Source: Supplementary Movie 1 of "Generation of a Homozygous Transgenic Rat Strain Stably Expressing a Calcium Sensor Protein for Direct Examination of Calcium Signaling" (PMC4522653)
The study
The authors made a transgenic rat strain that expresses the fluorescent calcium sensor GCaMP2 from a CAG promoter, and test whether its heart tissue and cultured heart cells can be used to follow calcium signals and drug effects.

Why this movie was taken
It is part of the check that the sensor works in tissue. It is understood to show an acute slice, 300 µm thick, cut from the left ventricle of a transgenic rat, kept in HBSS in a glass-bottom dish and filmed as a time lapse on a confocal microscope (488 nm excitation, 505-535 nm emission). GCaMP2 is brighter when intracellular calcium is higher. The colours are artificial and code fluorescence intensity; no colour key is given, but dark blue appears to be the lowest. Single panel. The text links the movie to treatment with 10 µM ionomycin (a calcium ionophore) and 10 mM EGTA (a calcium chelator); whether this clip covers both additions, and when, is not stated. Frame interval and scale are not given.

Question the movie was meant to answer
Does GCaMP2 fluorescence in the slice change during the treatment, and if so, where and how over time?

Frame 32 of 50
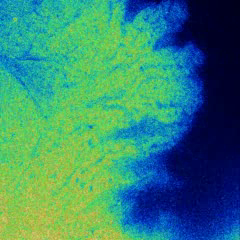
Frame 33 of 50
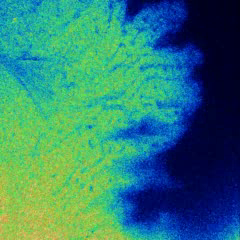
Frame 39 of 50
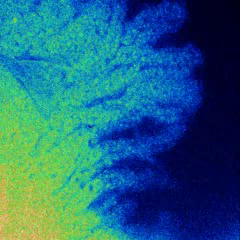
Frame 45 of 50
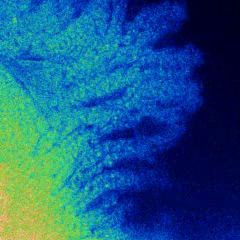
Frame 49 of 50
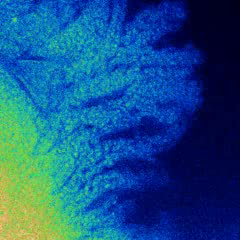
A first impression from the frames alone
Outer muscle ends dimmer than it was before treatment. The frames show these bundles passing below their frame 1 level and staying there. If the starting signal were calcium-free sensor in healthy resting cells, chelation should return it to about that level. Inference: cut-edge cells may have begun with raised calcium, in which case the early image is partly an injury map. Sensor loss through leaky membranes, acidification as EGTA binds calcium, or removal of bath haze would give the same result.

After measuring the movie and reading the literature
Calcium removal dims muscle edge below starting glow
After a calcium carrier and then a calcium binder were added to one heart slice, muscle near its edge ended dimmer than it began, which fits loss of background haze plus removal of normal resting calcium, and the paper's own graph already shows it.

A resting heart cell keeps some calcium on its sensor. Opening the membrane with ionomycin and then binding calcium with EGTA should therefore take the glow below where it began. The first reader assumed healthy cells would return to about their starting level, and so suspected injured edge cells. No test here can prove the cause: there is one slice, no calcium-insensitive label, no calcium add-back and no pH control.

The raw dimming is clear. With intensity recovered from the colours and checked against the authors' traces, all 84 of 84 blocks within 40 pixels of the edge end below start, against 9 of 93 deep blocks. Drift is at most 0.4 pixel.

Part of it is not muscle. Clean bath drops from 13.5 to 7.3 in one frame at ionomycin addition, and bath beside the rim falls by about 7, as much as the rim's own 6.8. After bath subtraction, the rim and lobes are uncertain: 21 of 32 blocks remain below start on one intensity scale, 7 of 32 on another. An inner band of fingers and ROI5 holds up better, at 38 or 33 of 40. A contrast test meant to bypass haze fell at the rim too, but also in the brightening core, so it decides nothing.

For the inner band, ordinary calcium removal is the likeliest cause. Cultured cells in the same paper, with no cut surface, do the same: all 4 ROIs of Fig. 3C and all 12 mean traces of Figs 4 and 5 end below start, two of the traces being wild-type cells with a chemical dye. How much calcium the slice held at rest cannot be fixed. The band's resting fraction is 0.09-0.16 with bath correction and 0.32-0.36 without, against about 0.24-0.33 read from Fig. 3C. Injury is thus unnecessary but not excluded, and the edge's larger ionomycin rise is weak evidence because mid-depth tissue rises equally in raw units. Acidification is also open, since such sensors are pH sensitive near physiological pH. Only about half of blocks at 20-40 pixels depth had levelled off.

The paper already plots the effect. Fig. 3A is this slice, with ROI5, ROI1 and the bath ROI ending below start; the text calls it depletion and Methods use EGTA for calibration. What remains is a caution that falling background exaggerates the edge dimming. I commit at about 75% to haze loss plus ordinary calcium removal; interest is low.

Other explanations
Injury map (edge cells began with raised calcium): predicts a resting fraction above uninjured cells. Corrected, only 2 of 40 (linear) or 0 of 40 (cubic) inner-band blocks exceed 0.33; uncorrected, 19 or 26 of 40 do, so this is not excluded. Fold rise is larger at the edge than in the deep core (raw 1.66-1.71 versus 1.44) but equal to mid-depth tissue (1.64-1.66), so it is weak evidence (linear scale). About 0.07.
Sensor leak: bath ends lower, not higher; dilution could hide a leak. About 0.05.
Acidification as EGTA binds calcium: GCaMP sensors have a pKa near physiological pH (PMC8660884); bath pH not measured, cannot be separated. About 0.08 as main cause, 0.2 as contributor.
Haze alone: could account for much of rim and lobes; fingers drop 13 against a bath loss of 6-7, so it needs about twice that haze over tissue. About 0.05.
Bleaching: ROI5 falls only about 2-5% over the untreated frames and others are flat. Drift rejected; focus change or contraction not excluded (fine-pattern correlation about 0.85).

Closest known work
PMC4522653 (opened, source; nearest): the same slice plotted with the same result. Left over here: bath subtraction showing that much of the rim's fall is haze while an inner band keeps a fall, which is a measurement caveat and not new biology.
PMC2262942 (opened, passages): GCaMP2 in neurons; same sensor, no slice ionomycin/EGTA test found in the passages read.
PMC10488113 (opened, passages): cut heart slices contain permeable, dying cells; bears on injury, by dextran staining and not calcium.
PMC8660884 (opened, passages): GCaMP-type sensors are pH sensitive with pKa near physiological pH; bears on acidification, not in heart slices.
Ionomycin plus EGTA as minimum-fluorescence calibration is established knowledge.

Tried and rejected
Fine-contrast comparison meant to ignore haze: contrast also fell in the brightening core, so it does not decide. Resting-fraction map: meaningless in core and upper left, where EGTA had not finished. ROI6 alone as bath: lower-right tissue glow contaminates that corner, so the clean right edge and a strip next to the rim were also used. My first wording, that the rim's fall is wholly haze, was too strong: 21 of 32 rim and lobe blocks still end lower with the linear scale, 7 of 32 with the cubic. My first argument from larger edge fold rise was also too strong, because mid-depth tissue rises equally in raw units. Drift and baseline bleaching rejected as full explanations.

